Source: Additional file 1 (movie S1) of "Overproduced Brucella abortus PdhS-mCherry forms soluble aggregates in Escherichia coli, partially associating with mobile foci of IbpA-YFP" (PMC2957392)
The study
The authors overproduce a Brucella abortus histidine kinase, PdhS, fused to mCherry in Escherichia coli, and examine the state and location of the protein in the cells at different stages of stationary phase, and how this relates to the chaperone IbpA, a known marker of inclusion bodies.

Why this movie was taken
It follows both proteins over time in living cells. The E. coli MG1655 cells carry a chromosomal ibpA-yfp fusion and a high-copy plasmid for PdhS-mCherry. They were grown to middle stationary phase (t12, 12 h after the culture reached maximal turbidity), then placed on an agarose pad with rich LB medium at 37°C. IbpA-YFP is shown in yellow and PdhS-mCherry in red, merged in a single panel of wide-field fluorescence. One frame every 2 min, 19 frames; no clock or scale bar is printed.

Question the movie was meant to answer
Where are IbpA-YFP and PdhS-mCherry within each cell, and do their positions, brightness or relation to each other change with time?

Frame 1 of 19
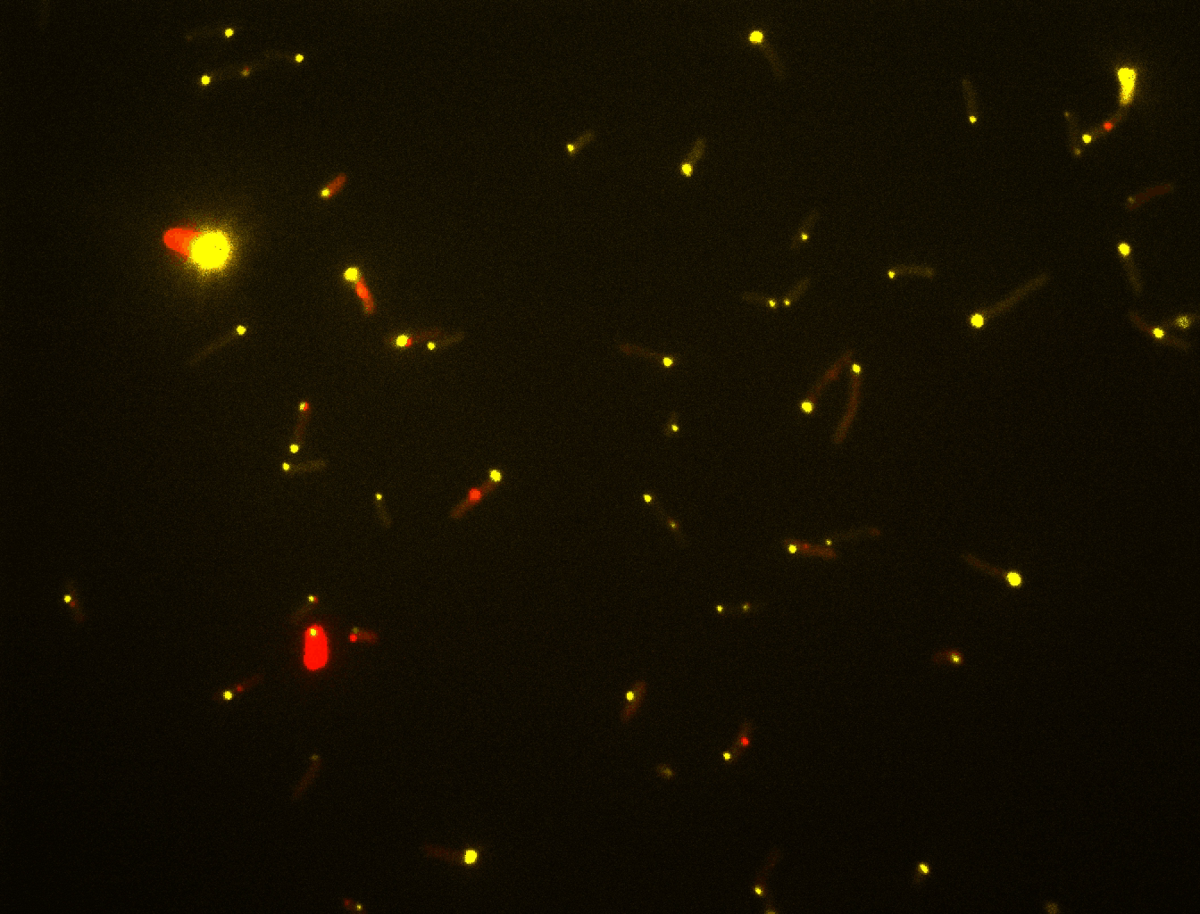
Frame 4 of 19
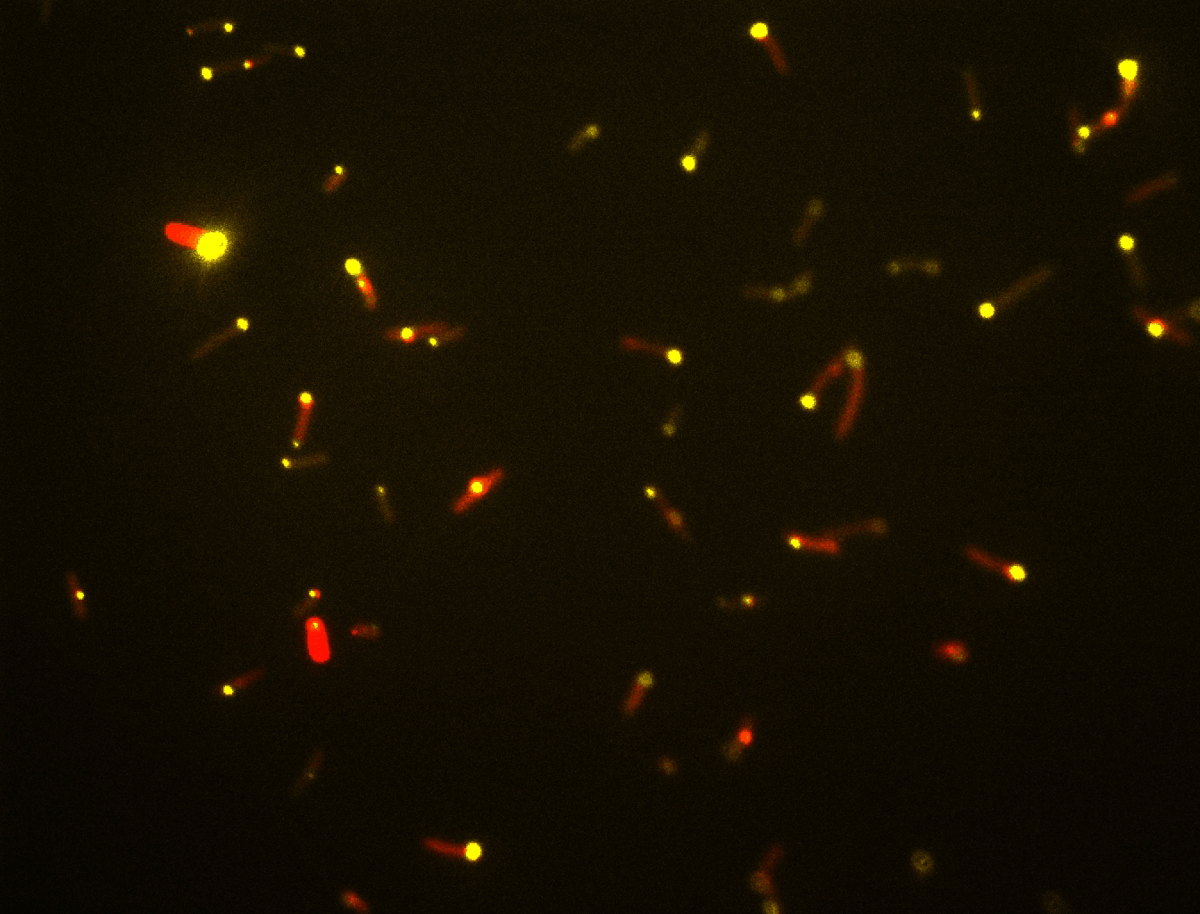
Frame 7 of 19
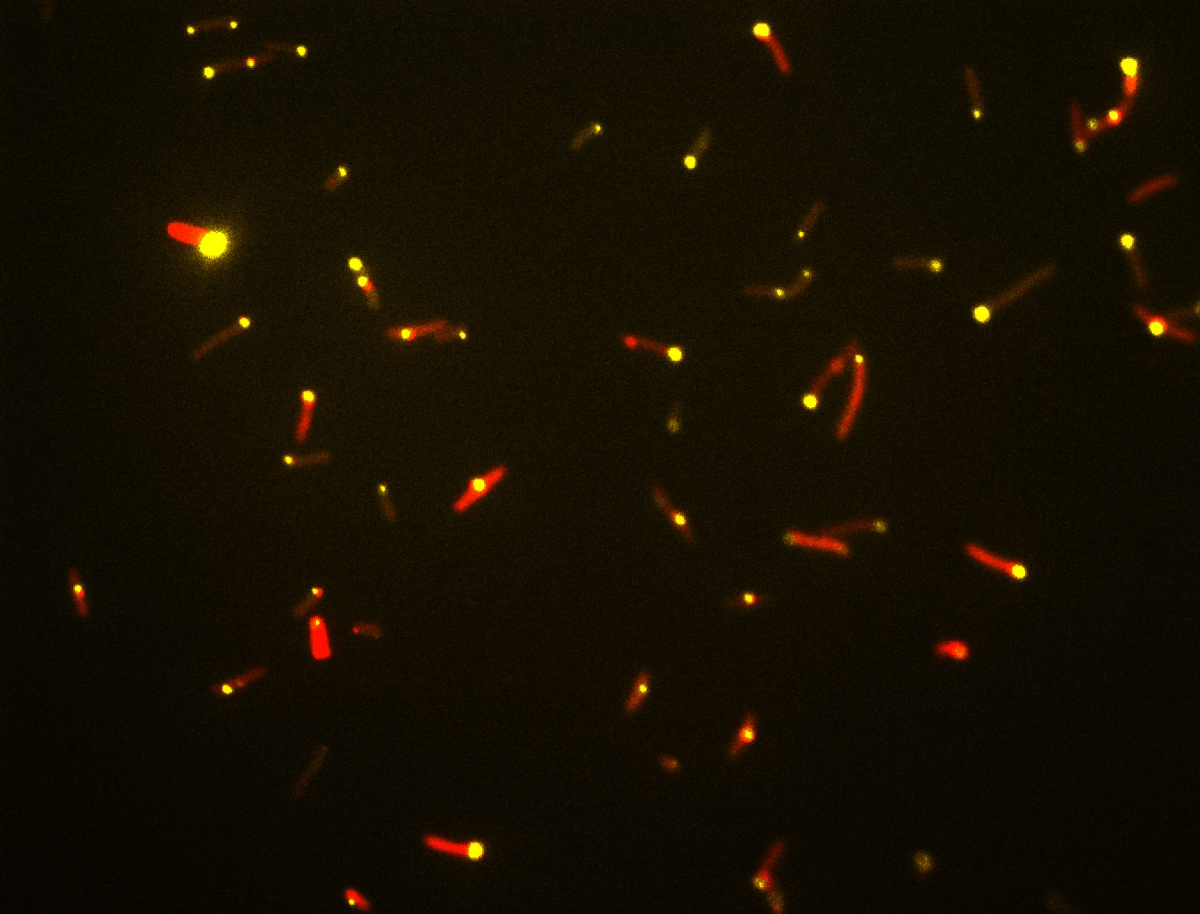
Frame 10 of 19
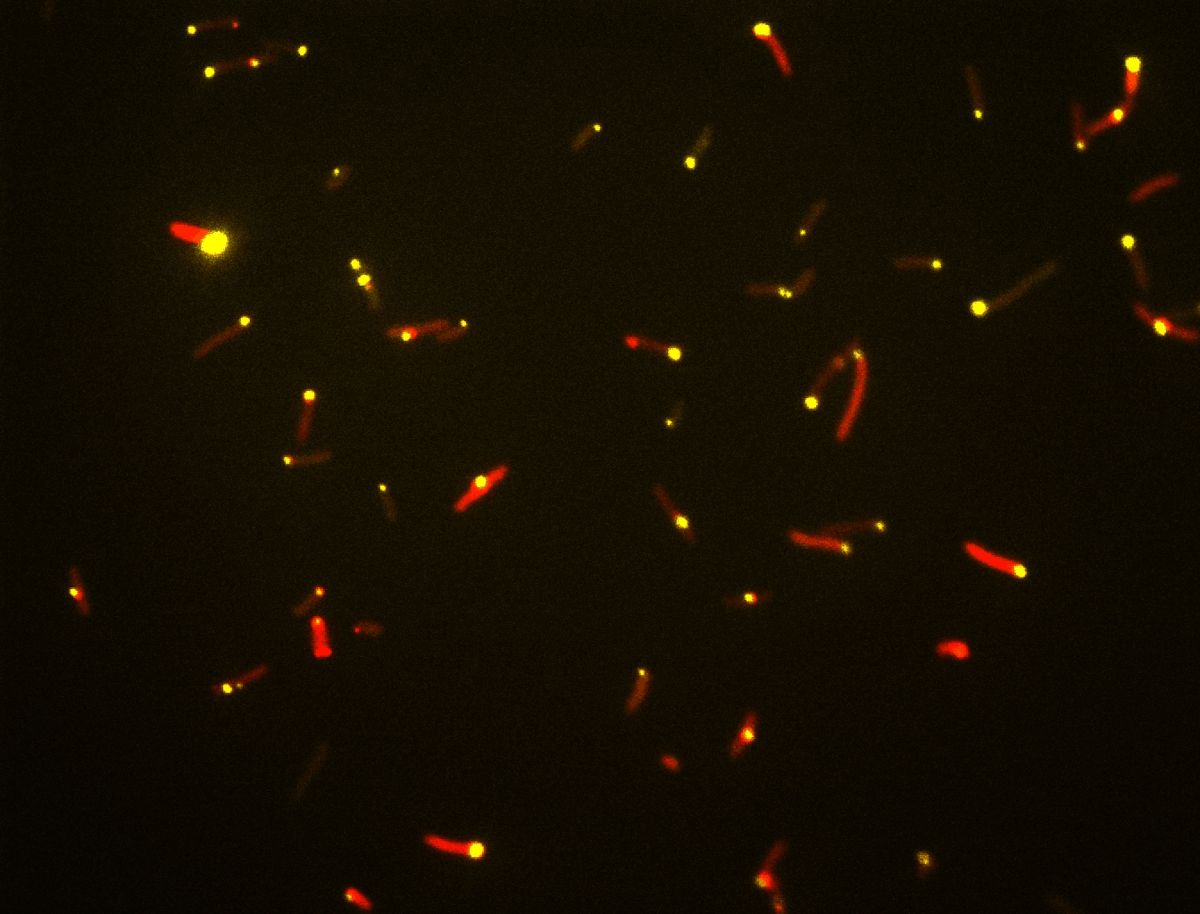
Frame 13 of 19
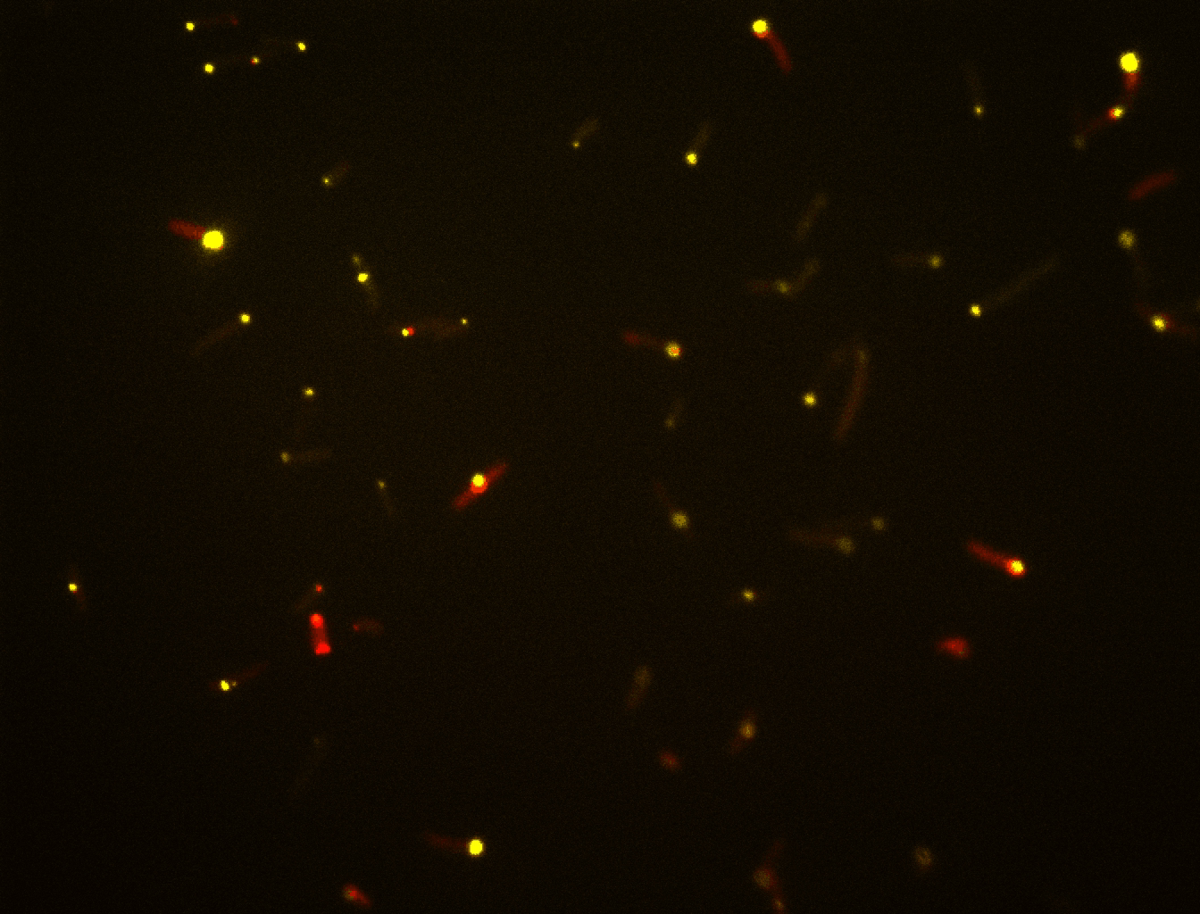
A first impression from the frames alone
A whole IbpA focus leaves a pole, docks on a mid-cell PdhS assembly and stays. Seen: IbpA lies at the pole in frame 1, against PdhS in frame 2, on it in frame 3, and remains there through frame 13; the IbpA focus keeps the same site to the end. A large focus that diffuses freely should leave again or return to a pole, so stable capture is implied. The mid-cell site is unusual, because inert aggregates usually settle at poles or between nucleoids. Diffuse PdhS in this cell brightens strongly from about frame 3, just after docking, but cells without docking brighten too, so a causal link is only a guess.

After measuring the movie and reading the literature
Chaperone spot docks on a protein clump
In one bacterium a bright chaperone spot leaves the cell end, reaches a clump of foreign protein near the middle within four minutes and stays beside it; the source paper already shows this as its main example, and no other clump in the movie was seen to gain its chaperone in one whole step.

The tests that would prove binding cannot be run: there is no nucleoid stain, z-stack or fast imaging, and the paper has no second movie. The one repeat test available came out against generality. Of six compact PdhS bodies with a separate IbpA focus in frame 1, only one gained it by whole-focus docking.

In that cell the observation is right. IbpA goes from 0.88 of cell length to 0.72 and 0.56 in frames 1-3, then stays at 0.51-0.57 to frame 13, with PdhS near the middle. The centre distance falls from 28 to 16 to 7 px and stays below 8. Steps fall from about 13 to about 1 px, and green signal leaves the start site as it appears at the body. Drift and changing focus cannot produce that relative motion.

Retention by the PdhS body is plausible for this cell but not shown. In its favour, foci in some cells without an evident compact body keep jumping, and four of four bodies with IbpA beside them from frame 1 keep it nearby. Against it, two bodies had IbpA near or on them without lasting retention, one focus slowed without a visible body, many foci never moved, and two foci near mid-cell stayed with no red body, though perhaps at a cell junction. Nucleoid-free gaps are known resting places for IbpA aggregates at poles and mid-cell. Mid-cell is therefore less unusual than the first reader thought; the paper counts 10% of PdhS foci there.

Two bodies instead gained IbpA signal gradually while a separate focus remained visible. Exchange is possible but untested; synthesis, bleed-through, focus and saturation are not excluded. One of these, (745,741), I had earlier called a repeat, and I withdraw that.

A specific link from docking to diffuse PdhS is not supported: diffuse red rises in 21 of 23 regions and in this cell starts before overlap. The two exceptions are the brightest regions. Red is gone field-wide by frame 14, and yellow saturation hides PdhS under IbpA.

The source paper reports the finding in its text and displays and plots what is evidently the same cell in Fig. 5B and 5C. All other figures and the supplement were opened. What remains new is a count showing that the headline event is 1 of 6 here, and a control that weakens the proposed link to PdhS release, both from one display-scaled movie.

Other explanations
1) Shared nucleoid-free gap without binding, about 28%. For: IbpA aggregates accumulate at poles and mid-cell by diffusion plus nucleoid occlusion (PMC3636022); near (772,303) two IbpA foci stay roughly in place with no red body, though this may be where two cells meet. Against: nothing decisive, since DNA is not stained.
2) Projection only, about 5%. For: centres stay offset and there is no z-stack. Against: both remain together for 11 frames.
3) Drift, refocus or display artefact, about 2%. For: defocus and saturation are real. Against: neither moves one focus 28 px relative to a red body in the same cell.
4) Docking causes the diffuse PdhS rise: not supported. The rise is in 21 of 23 regions and begins before overlap. Synthesis, mCherry maturation or display effects are untested alternatives; a smaller docking contribution is not excluded.

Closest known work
PMC2957392 (opened): same event, evidently same cell, reported and plotted; it shows 10 min and no count. PMC3636022 (opened, passages): IbpA-YFP aggregates move by diffusion and accumulate at poles and mid-cell through nucleoid occlusion, with irreversible aggregation in the model; no second labelled client. PMC5966378 (opened, passages): nucleoid exclusion of DnaK-substrate complexes and exchange between poles by FRAP; no IbpA docking. PMC4123723 (abstract only): polar localisation of aggregating proteins. Left as new: only the counts and the two caveats (gradual gain, field-wide diffuse rise), from one display-scaled movie.

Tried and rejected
First crop missed the cell and was redone. Comparison points in a check mostly fell on background and were replaced by segmented regions. PdhS beneath yellow could not be measured. Automated linking can swap neighbours, e.g. (431,345), and is qualitative for dim foci. Automated red-peak detection gave 34 candidates, many of them edges of saturated cells or diffuse cytoplasm; the 20 strongest were viewed and the 6 + 4 compact bodies were chosen by eye; elongated cell (359,284)/(365,295) and the saturated cells were left out. Rejected: (745,741) as a clean repeat of docking; docking as the specific cause of the diffuse red rise.

